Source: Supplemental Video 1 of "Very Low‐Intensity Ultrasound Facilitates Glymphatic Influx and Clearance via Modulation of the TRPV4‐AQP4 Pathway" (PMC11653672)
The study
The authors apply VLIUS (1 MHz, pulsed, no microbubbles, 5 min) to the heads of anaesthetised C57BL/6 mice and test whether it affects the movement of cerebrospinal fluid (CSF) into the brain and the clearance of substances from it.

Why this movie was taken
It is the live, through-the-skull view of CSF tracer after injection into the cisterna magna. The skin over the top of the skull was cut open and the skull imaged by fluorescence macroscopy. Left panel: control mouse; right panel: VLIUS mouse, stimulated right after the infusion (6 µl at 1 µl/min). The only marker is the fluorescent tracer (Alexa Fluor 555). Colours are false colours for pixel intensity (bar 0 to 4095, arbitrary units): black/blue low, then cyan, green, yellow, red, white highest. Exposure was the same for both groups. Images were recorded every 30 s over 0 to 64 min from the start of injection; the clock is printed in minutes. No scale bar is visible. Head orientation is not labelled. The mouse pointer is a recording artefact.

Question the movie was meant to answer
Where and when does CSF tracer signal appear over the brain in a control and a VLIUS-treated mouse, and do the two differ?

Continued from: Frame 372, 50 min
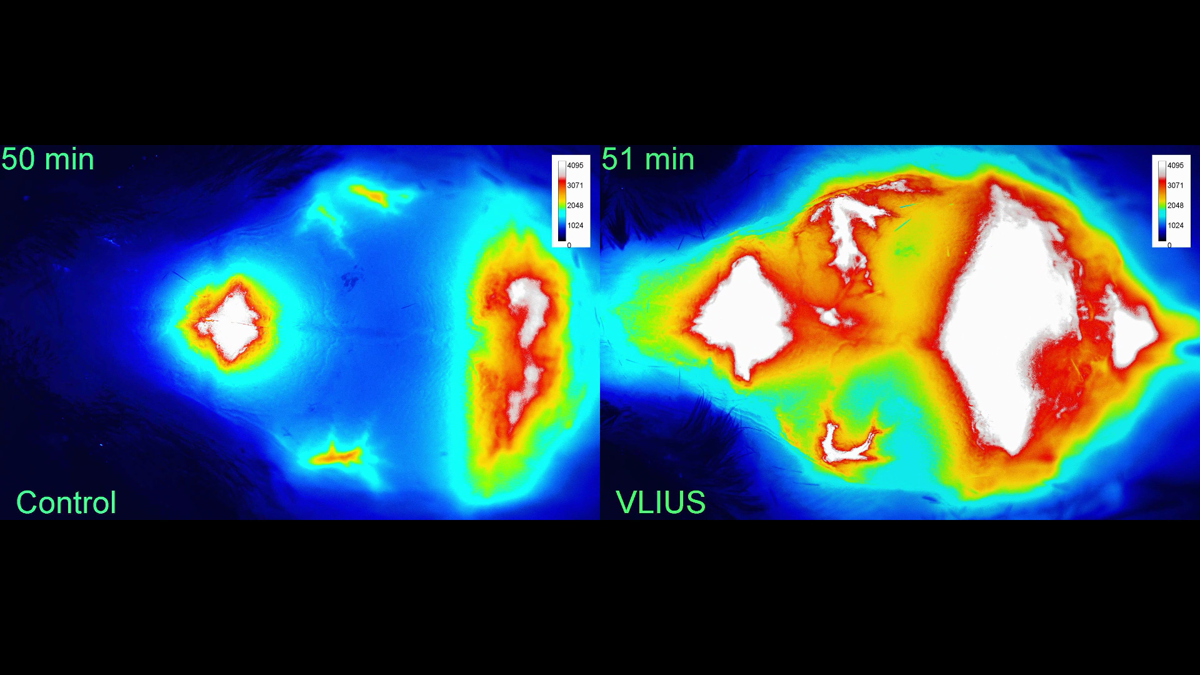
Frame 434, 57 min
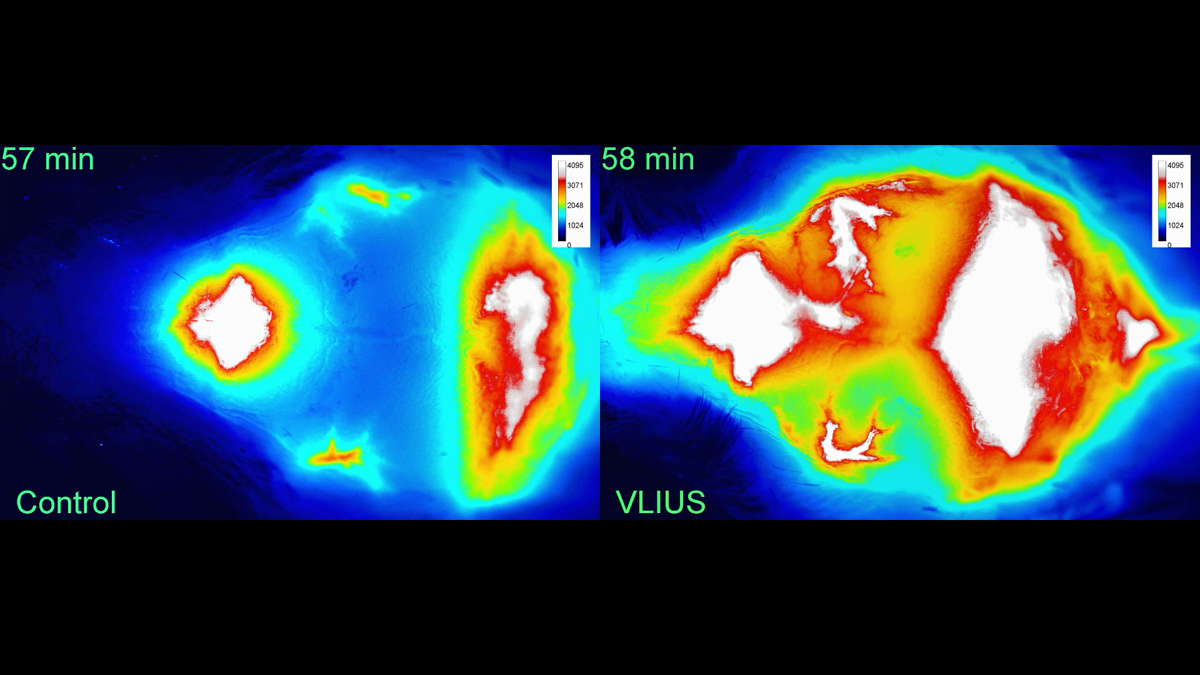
In the VLIUS mouse, CSF tracer still collects in the forward spaces while the most caudal pool suddenly loses ground. At 51 min the front and middle of the head dim for one 30 s image, the cortical fields by about a tenth, and then recover. As they recover, the saturated pool at the presumed injection end is about a third smaller, and the nearby spots behind the cerebellar pool have dropped below saturation. CSF drainage should not act in one step and spare the rest of the head, so handling, refocusing or fluid shifting at the injection site is likelier. The pool shrinks more slowly afterwards, which could be forward redistribution, seepage into neck tissue or true outflow. The frontal focus and the midline spot behind it grow together into one saturated strip by about 56 min, consistent with a shared midline space along dura, veins or sutures.

In the control, the caudal cores join into one band by about 55 min, supporting one continuous fluid space. The frontal focus expands and its dark line largely disappears, so a thin shadow over one pool now seems likelier than two separate pools, although saturation could hide a real divide. The front arm of the forked lateral site keeps fading while its rear arm and the opposite streak gain about a twentieth, so onward loss may exceed supply in that arm alone.

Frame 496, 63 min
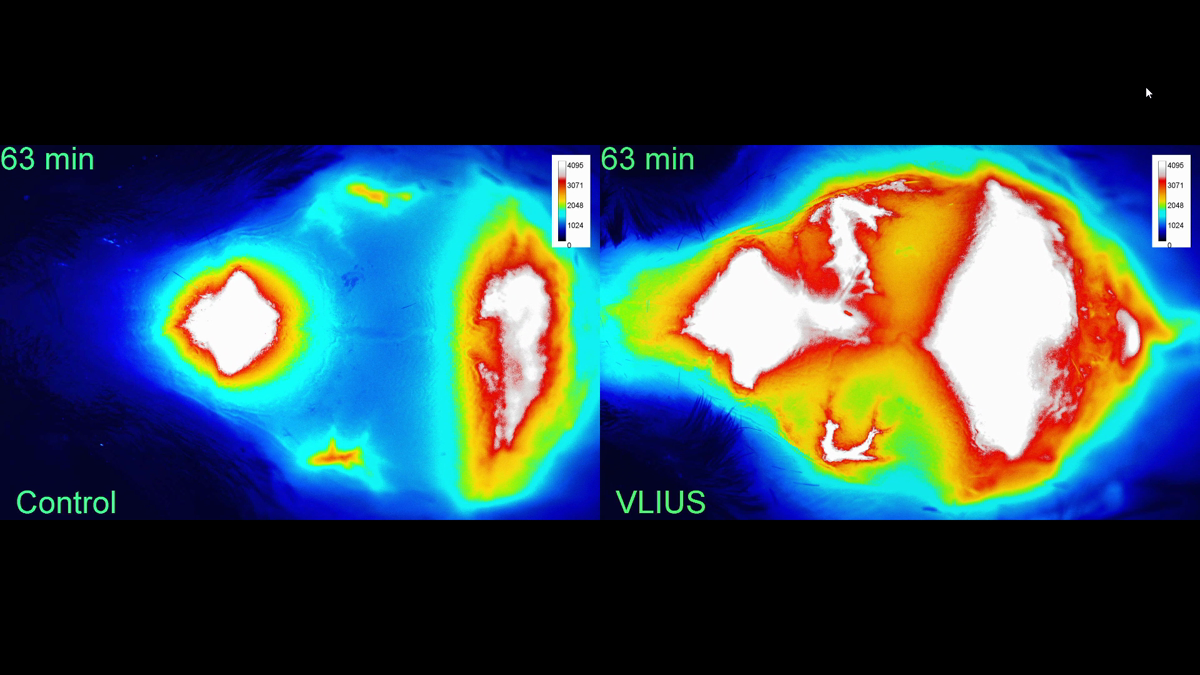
Tracer-laden CSF is still collecting in both mice some 57 minutes after infusion ended. In the VLIUS mouse, the frontal–midline strip widens and joins the lateral branch by 63 min, supporting a connected dural, perivenous or sutural path, and the dimmer cortical field brightens further, though tissue entry remains unshown. In the control, the frontal focus enlarges slowly within its diamond shape and the caudal band fills. The lateral streaks hold nearly steady except for the front arm of the forked site, which keeps fading and is now about a tenth below its peak, although the cortex around it has brightened. This is a small but sustained local loss, consistent with tracer moving on faster than it arrives there.

The VLIUS mouse's caudal pool loses its rear tip abruptly by about 59 min, leaving a crescent that then barely changes. A second such step again looks more like fluid shifting at the injection site than CSF drainage; the cerebellar pool's rear margin is actually gaining.

By 63 min the VLIUS mouse shows earlier and more extensive dorsal tracer along broadly shared routes. With one mouse each and no pre-stimulation view, unequal delivery remains possible, and clearance from the head is not demonstrated.

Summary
Cerebrospinal fluid carries tracer from the cisterna magna through the subarachnoid spaces; from other work, some then enters brain along perivascular spaces and some leaves by meningeal and nasal routes. At 11 min the control's dorsal surface is nearly empty, whereas the VLIUS mouse already has a saturated caudal pool and one-sided signal over the probable cerebellum. By 24 min VLIUS tracer marks both cerebellar sides, the lateral branches and a frontal midline focus; the control has caudal foci and only faint frontal and lateral signal, both emerging at about 23 min. Because no bright dorsal path precedes the frontal and lateral sites, they were probably supplied from basal cisterns. By 38 min the control shows paired lateral streaks, a frontal focus and joining caudal foci, while the VLIUS cerebellar areas have merged across the midline. By 63 min both still accumulate tracer frontally. Two sites lose signal: the VLIUS caudal pool, in abrupt steps at about 52 and 59 min that probably reflect handling or fluid shifting at the injection site, and one arm of the control's forked lateral site, which fades by about a tenth after 45 min.

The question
The movie answers partly. It clearly shows where and when signal appears: caudally first, then frontally and laterally, with VLIUS signal earlier, stronger and more widespread at matched times (11, 24 and 63 min). The control's frontal focus runs some 13 to 15 minutes behind, its core nearing saturation at about 42 to 43 min against about 28 min. That gap widens little as the focus fills, so the control starts late more than it fills slowly. The movie does not show that ultrasound caused this. The mice already differ at the first frame, there is no pre-stimulation view, framing and focus differ, and each group has one animal, so dose or leakage could contribute. Through-skull signal cannot establish tissue entry, and clearance from the head is not demonstrated.

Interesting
First, the frontal pool forms apart from the caudal one and becomes the control's brightest site along with the caudal band. It may be tracer held in the olfactofrontal cistern, where other mouse work found strong through-skull signal and retention but little dural elimination, with exit mainly through the nose (PMC7706057). I am moderately confident of ventral supply, less of outflow; tracer MRI and sampling of nasal mucosa and cervical lymph nodes would test both.

Second, the control's lateral streaks change little after 50 min while its frontal pool grows, and one arm fades. If they lie beside middle cerebral arteries, inflow may nearly balance onward loss. Confidence is low; bolus washout with two-photon imaging and labelled arteries could test it.

Third, only the VLIUS mouse fills a suture-like crossing joined to the frontal pool, and its cortical fields differ across the midline. This could be dural or perivenous spread with the falx limiting crossing, or leakage. Confidence is low; sectioned, decalcified heads with vessel and meningeal labels, plus sham-stimulated replicates, would distinguish these.

